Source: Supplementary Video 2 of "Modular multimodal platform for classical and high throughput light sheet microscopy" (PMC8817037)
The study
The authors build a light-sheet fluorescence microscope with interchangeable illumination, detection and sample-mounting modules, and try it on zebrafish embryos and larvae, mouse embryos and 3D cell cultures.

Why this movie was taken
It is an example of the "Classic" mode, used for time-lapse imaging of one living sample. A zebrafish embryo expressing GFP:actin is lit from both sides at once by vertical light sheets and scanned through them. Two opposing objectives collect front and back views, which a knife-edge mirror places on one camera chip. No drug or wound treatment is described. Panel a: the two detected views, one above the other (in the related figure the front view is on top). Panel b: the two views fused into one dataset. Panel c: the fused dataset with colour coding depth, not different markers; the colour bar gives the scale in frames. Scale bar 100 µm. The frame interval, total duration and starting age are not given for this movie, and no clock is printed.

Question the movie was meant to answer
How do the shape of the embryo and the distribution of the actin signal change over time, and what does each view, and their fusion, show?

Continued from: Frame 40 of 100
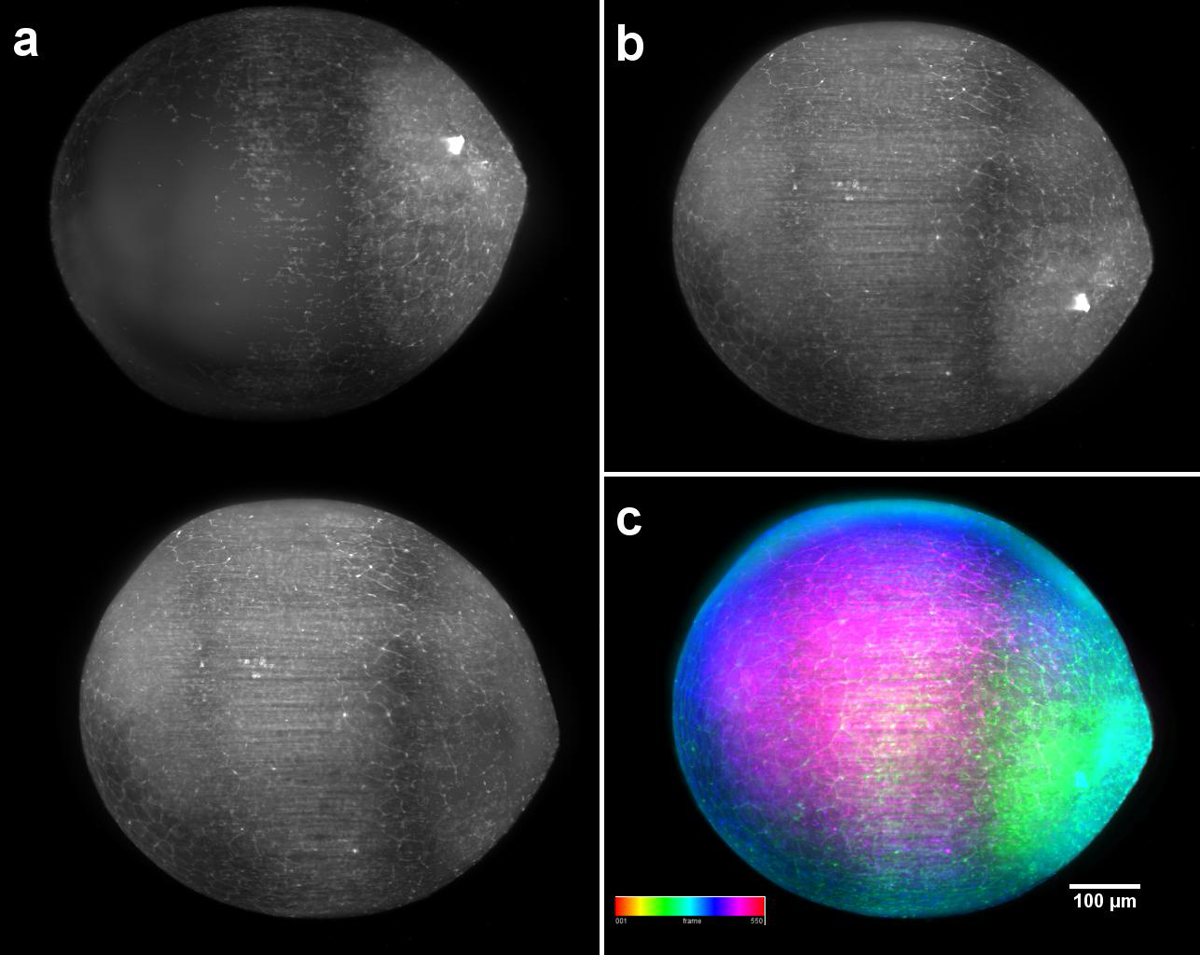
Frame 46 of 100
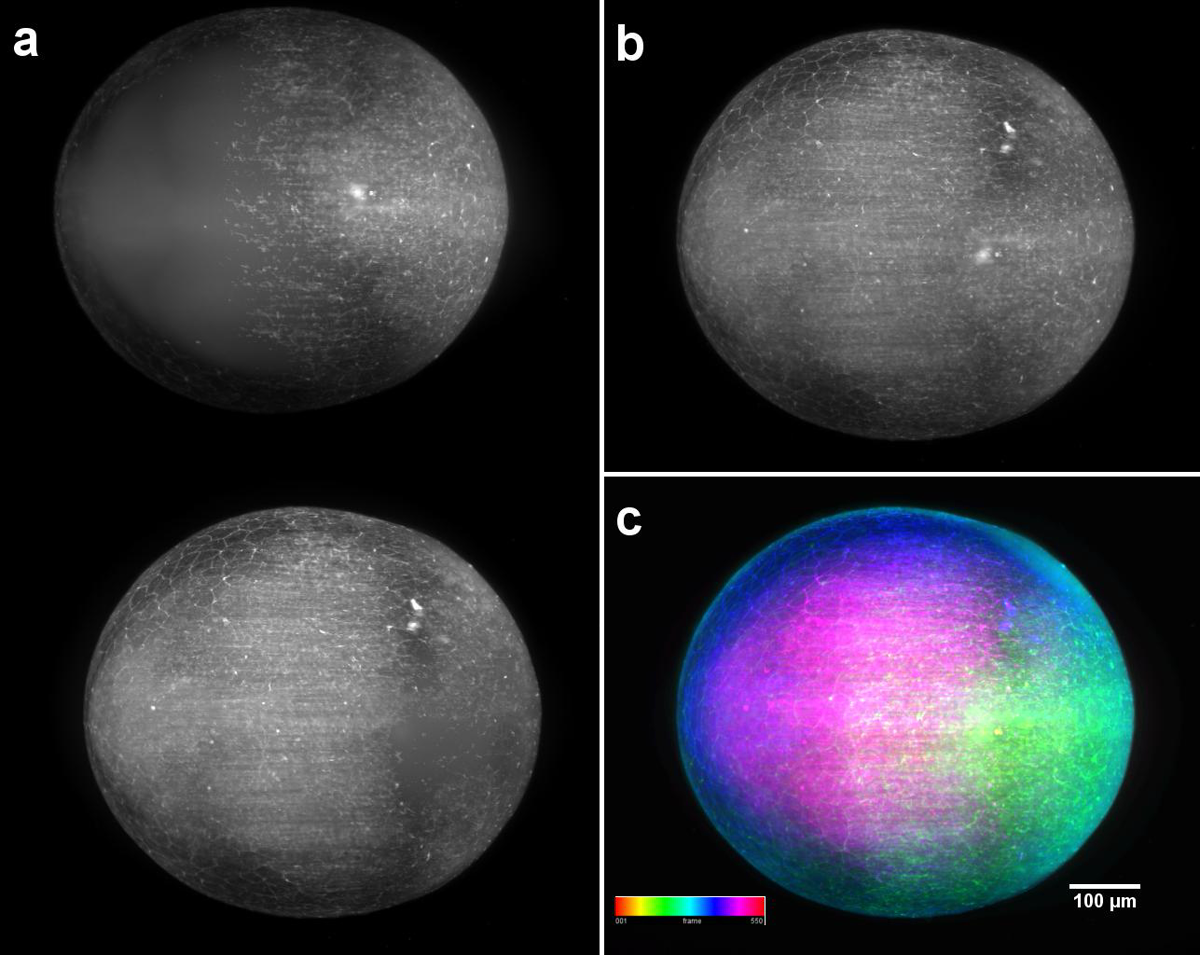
The embryo is past closure, and the actin left at the vegetal pole seems to be shrinking rather than reopening. The angular GFP:actin patch becomes a smaller, hazier spot of about 20 µm with a tiny satellite. The enveloping layer is probably dismantling its purse string or drawing the remnant inward, though changed lighting or depth could also dim it.

The embryo keeps rolling steadily, carrying this landmark about 150 µm across the front face, first along the flank and then inward. The pointed bulge turns toward the viewer and the outline shortens from about 690 to 650 µm at nearly constant width, so orientation explains much of the earlier taper and some of the elongation. Granular tissue still surrounds the closure site, consistent with a forming tail bud, but no axis is clearly resolved.

On the back, bright actin-rich spots become prominent by frame 46 beside a darker patch. These may be extruding or dying surface cells, or structures rotated into better illumination.

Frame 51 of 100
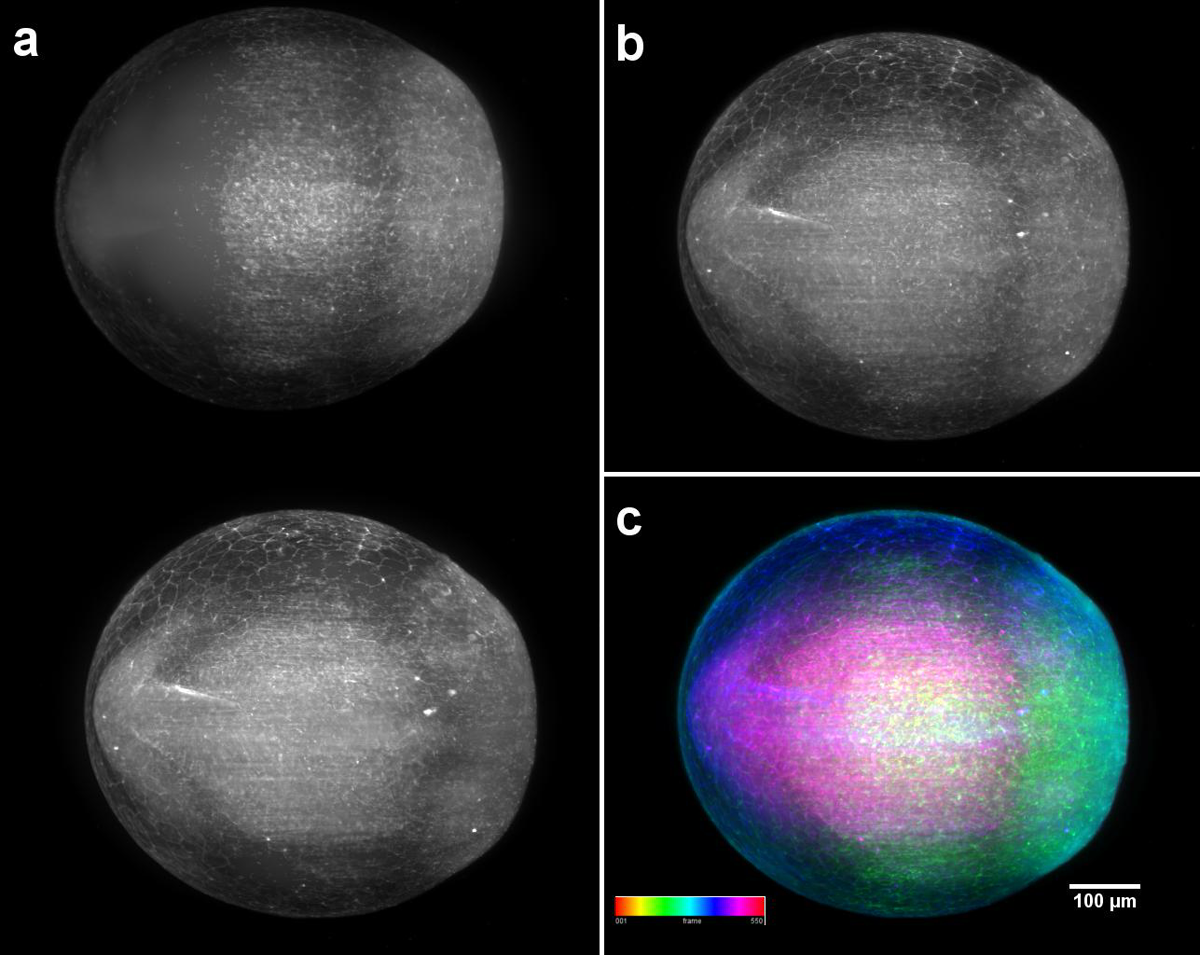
The embryo is moving from closing its epithelium to shaping its body axis. The actin remnant at the closure site keeps moving across the front face by about 30 µm per frame, is only a faint haze at frame 48 and is lost by frame 49, consistent with purse-string disassembly or burial, though rolling or overlying signal could also hide it. Dense granular tissue around its last position now occupies the middle of the front face, so the forming tail bud probably lies there.

On the back, a slanted GFP:actin line emerges at frame 49 and sharpens by frame 51 inside a wedge of dense tissue at the embryo's narrowing end. This is probably the anterior neural plate, where converging cells may concentrate actin along the midline, but a surface fold is possible. The line barely moves over frames 50–51, so rotation alone poorly explains its brightening. Large enveloping-layer polygons flank the wedge, while the opposite end flattens between two shoulders, probably as deep cells concentrate into axial tissue.

The bright back spots travel about 130 µm toward the middle and separate, fitting continued rolling plus loose or extruded cells.

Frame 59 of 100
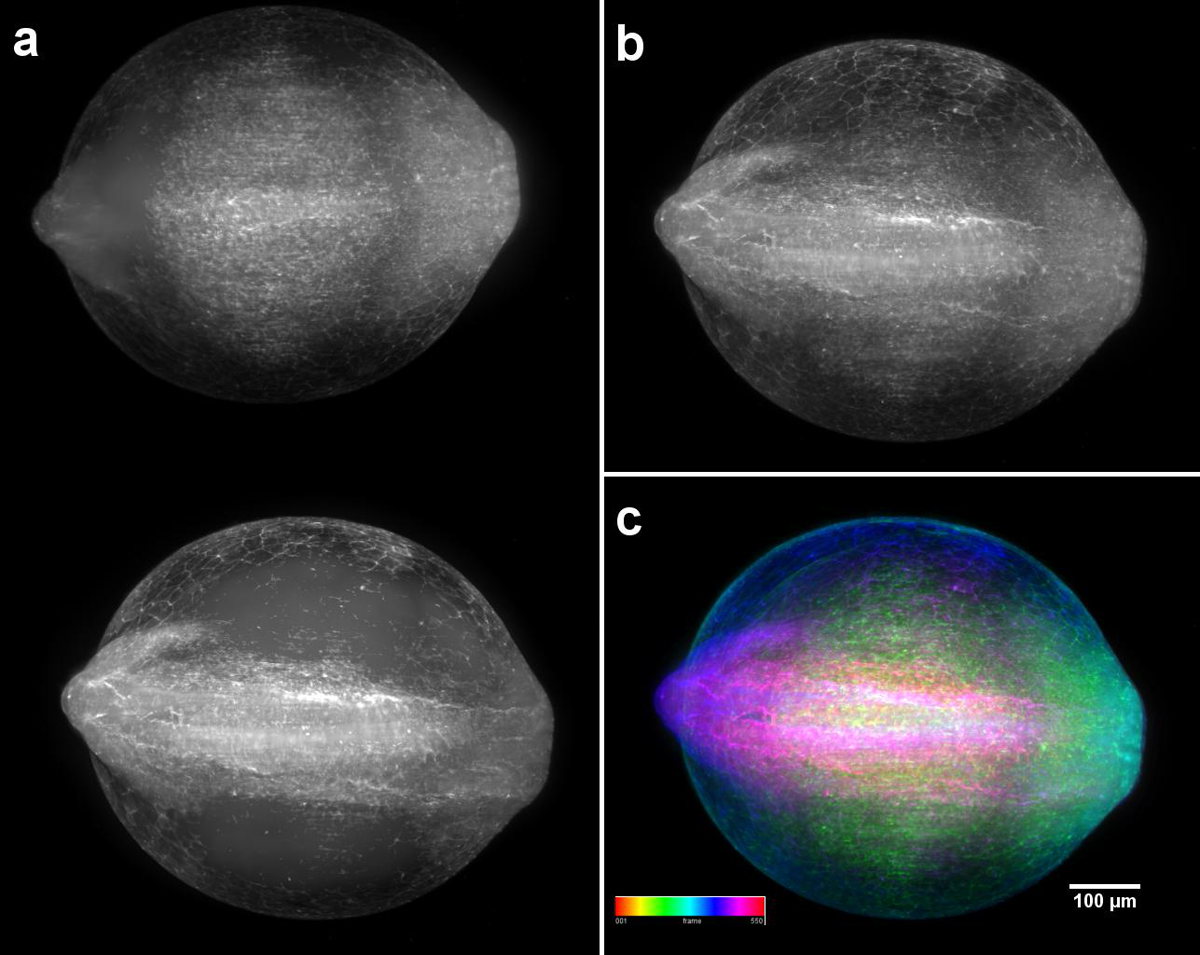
Convergence and extension now build a body axis across the back of the embryo, as deep cells gather at the dorsal midline. The dense tissue narrows from about 340 µm to a core of roughly 150 µm, steadily and from both sides. Sparsely covered yolk is left on both flanks, which rolling alone would not produce. The embryo lengthens from about 645 to 705 µm at nearly constant width, so real elongation is likely.

The short GFP:actin line fades, then longer lines run along the axis from about frame 55. This supports neural plate cells condensing into a keel, although an off-centre line could instead mark a tissue edge or surface fold. Fine cross-striations over the core are probably elongating neural plate cells, or uneven illumination.

The narrow end pushes out as a knob, mainly after frame 56, with a band of tissue sweeping back on one side; this is probably the rising head. At the blunt opposite end the axis probably bends around the yolk: on the front face the granular tissue that surrounded the closure site also narrows to a midline band, with an actin line along it from about frame 57. The tail bud therefore probably lies on the front face, but no marker confirms polarity.

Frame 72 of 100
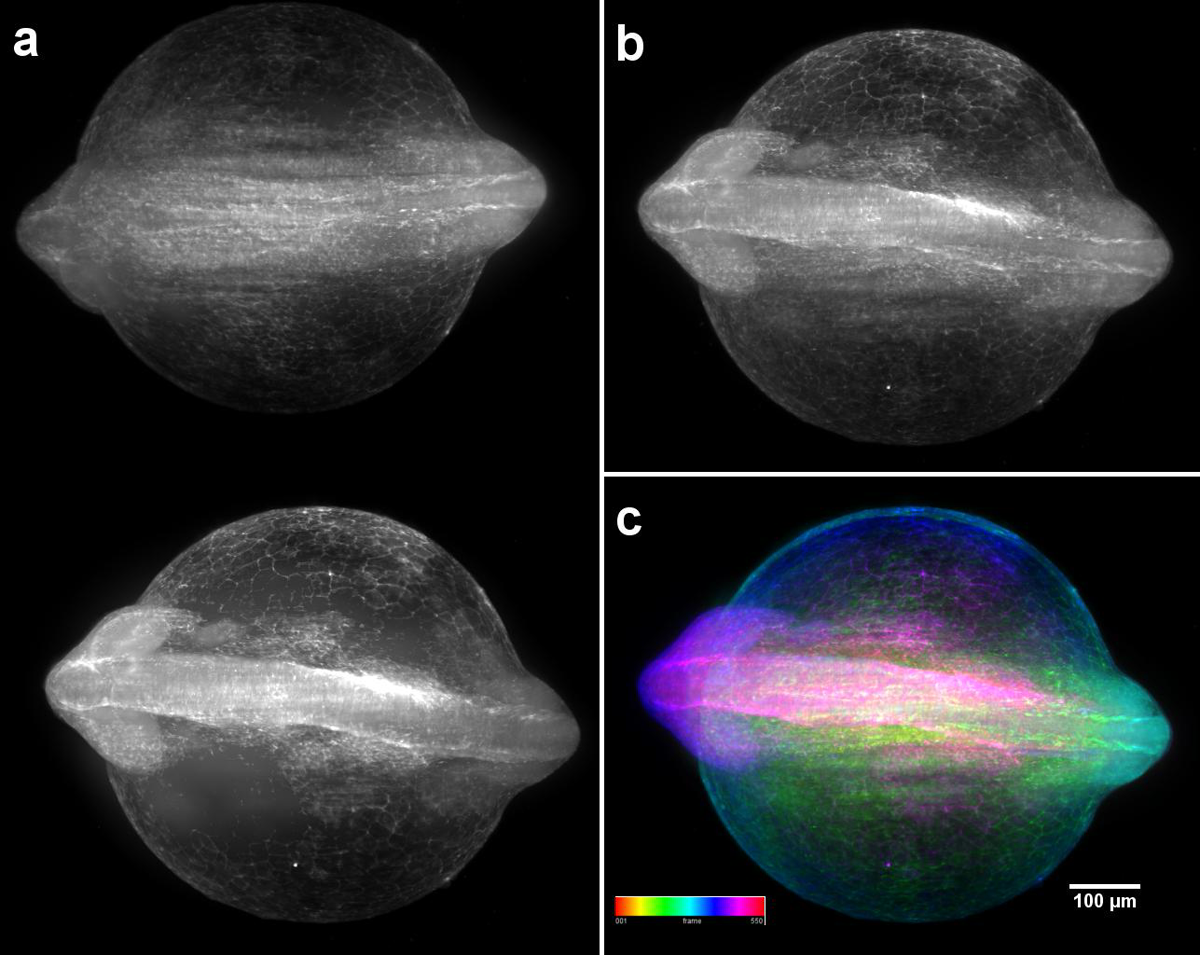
The embryo is turning its dorsal axis into a compact neural keel or rod, while the head begins to form paired optic vesicles. One lobe rounds up from the band noted earlier and a partner emerges on the other side, distinct by about frame 68. Such symmetry fits forebrain walls evaginating and strongly supports this end as the head. A small oval patch behind one lobe may be a cranial placode.

The midline tissue narrows from about 150 to 100 µm as the embryo lengthens from about 700 to 755 µm, consistent with continued convergence and extension. At the end opposite the head, the axis bulges farther from the yolk and its GFP:actin-lined borders continue around onto the front face, so this is probably trunk seen in profile. On the front, the granular band carries paired midline lines and ends in a rounded front, most likely the tail bud. That front advances some 35–40 µm over frames 66–72 and meets the base of the head, so one axis now nearly encircles the yolk.

The actin lines on the back follow the sharpened axial borders, favouring tissue edges over a midline seam. The fine striations across the midline most likely reflect neuroepithelial cells spanning the keel, though illumination stripes remain possible.

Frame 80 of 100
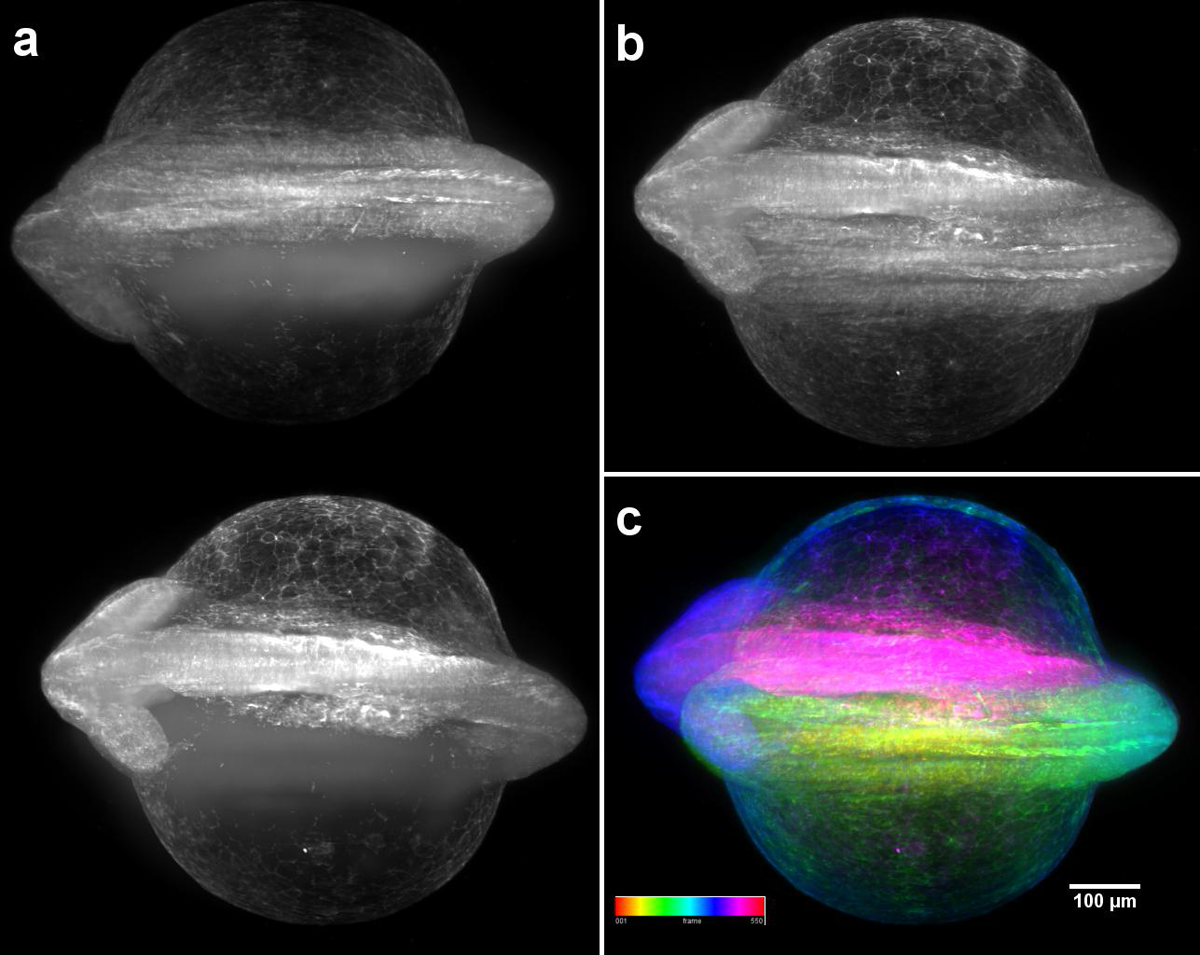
The optic vesicles are elongating and beginning to separate from the brain, while the trunk starts to segment. Both lobes sweep tailward like wings, and a cleft opens between the lower lobe's rear and the axis while its front stays joined. This matches the posterior-to-anterior separation described in other zebrafish work. The oval patch behind one lobe is no longer distinct, so the placode suggestion gains no support.

On the front, the posterior trunk and tail bud sharpen into a band. Beside its axial lines, near the bend of the trunk, transverse GFP:actin lines appear from about frames 76–78; two lie about 45 µm apart by frame 80. They fit epithelial boundaries between young somites, though few are resolved. Where the axial lines end in the tail bud, a darker oval about 45 × 30 µm appears from frame 73. This is probably Kupffer's vesicle, the left-right organiser, which sits at the notochord's end and opens its lumen early in somite formation (PMC5800858).

Below the back-face axis, scattered granular cells draw in by roughly 100 µm, whereas a bright spot farther out moves only about 25 µm. Modest rolling therefore seems insufficient; these are probably converging mesodermal or neural crest cells. The embryo lengthens only slightly, to about 770 µm.

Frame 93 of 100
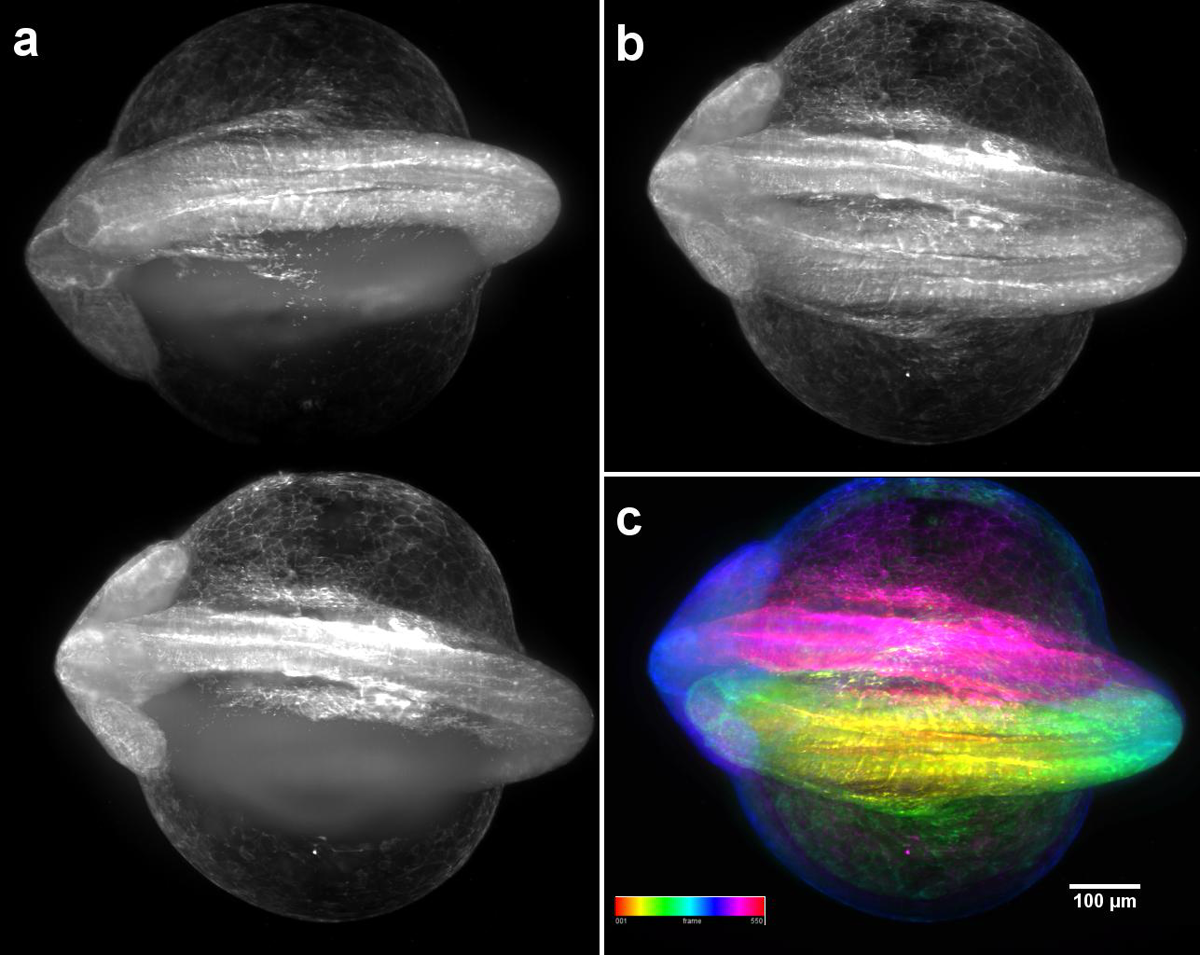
The posterior trunk on the front face is segmenting, and the tail bud is pressed up against the head. The band's edges sharpen mainly over frames 84–89, actin-rich lines run along its middle as borders of the axial tissue, and repeated transverse lines flank them on both sides by frames 89–93. Their spacing of about 50 µm and paired position fit somite boundaries, unlike the fine striations across the neural tissue on the back. A small bright spot on the lower back yolk moves only about 15 µm, so rolling is a poor explanation.

At the tailward end of the axial lines, a ringed patch about 60 µm wide becomes outlined from about frames 86–87. It follows the smaller dark oval seen there earlier, which has moved headward by roughly 90 µm since about frame 74 as the axis extended. It is probably Kupffer's vesicle, enlarged by lumen expansion, although no cilia or vesicle marker is present. It lies within the rounded tail tip and overlaps the head only because the single axis wraps almost fully around the yolk; depth coding shows the two bands continuing into each other around the trunk bend.

The optic vesicles continue to separate, their rear tips freer and more rounded. End-to-end length stays near 770 µm, so change is now mostly internal patterning, with flank cells still gathered beside the axis.

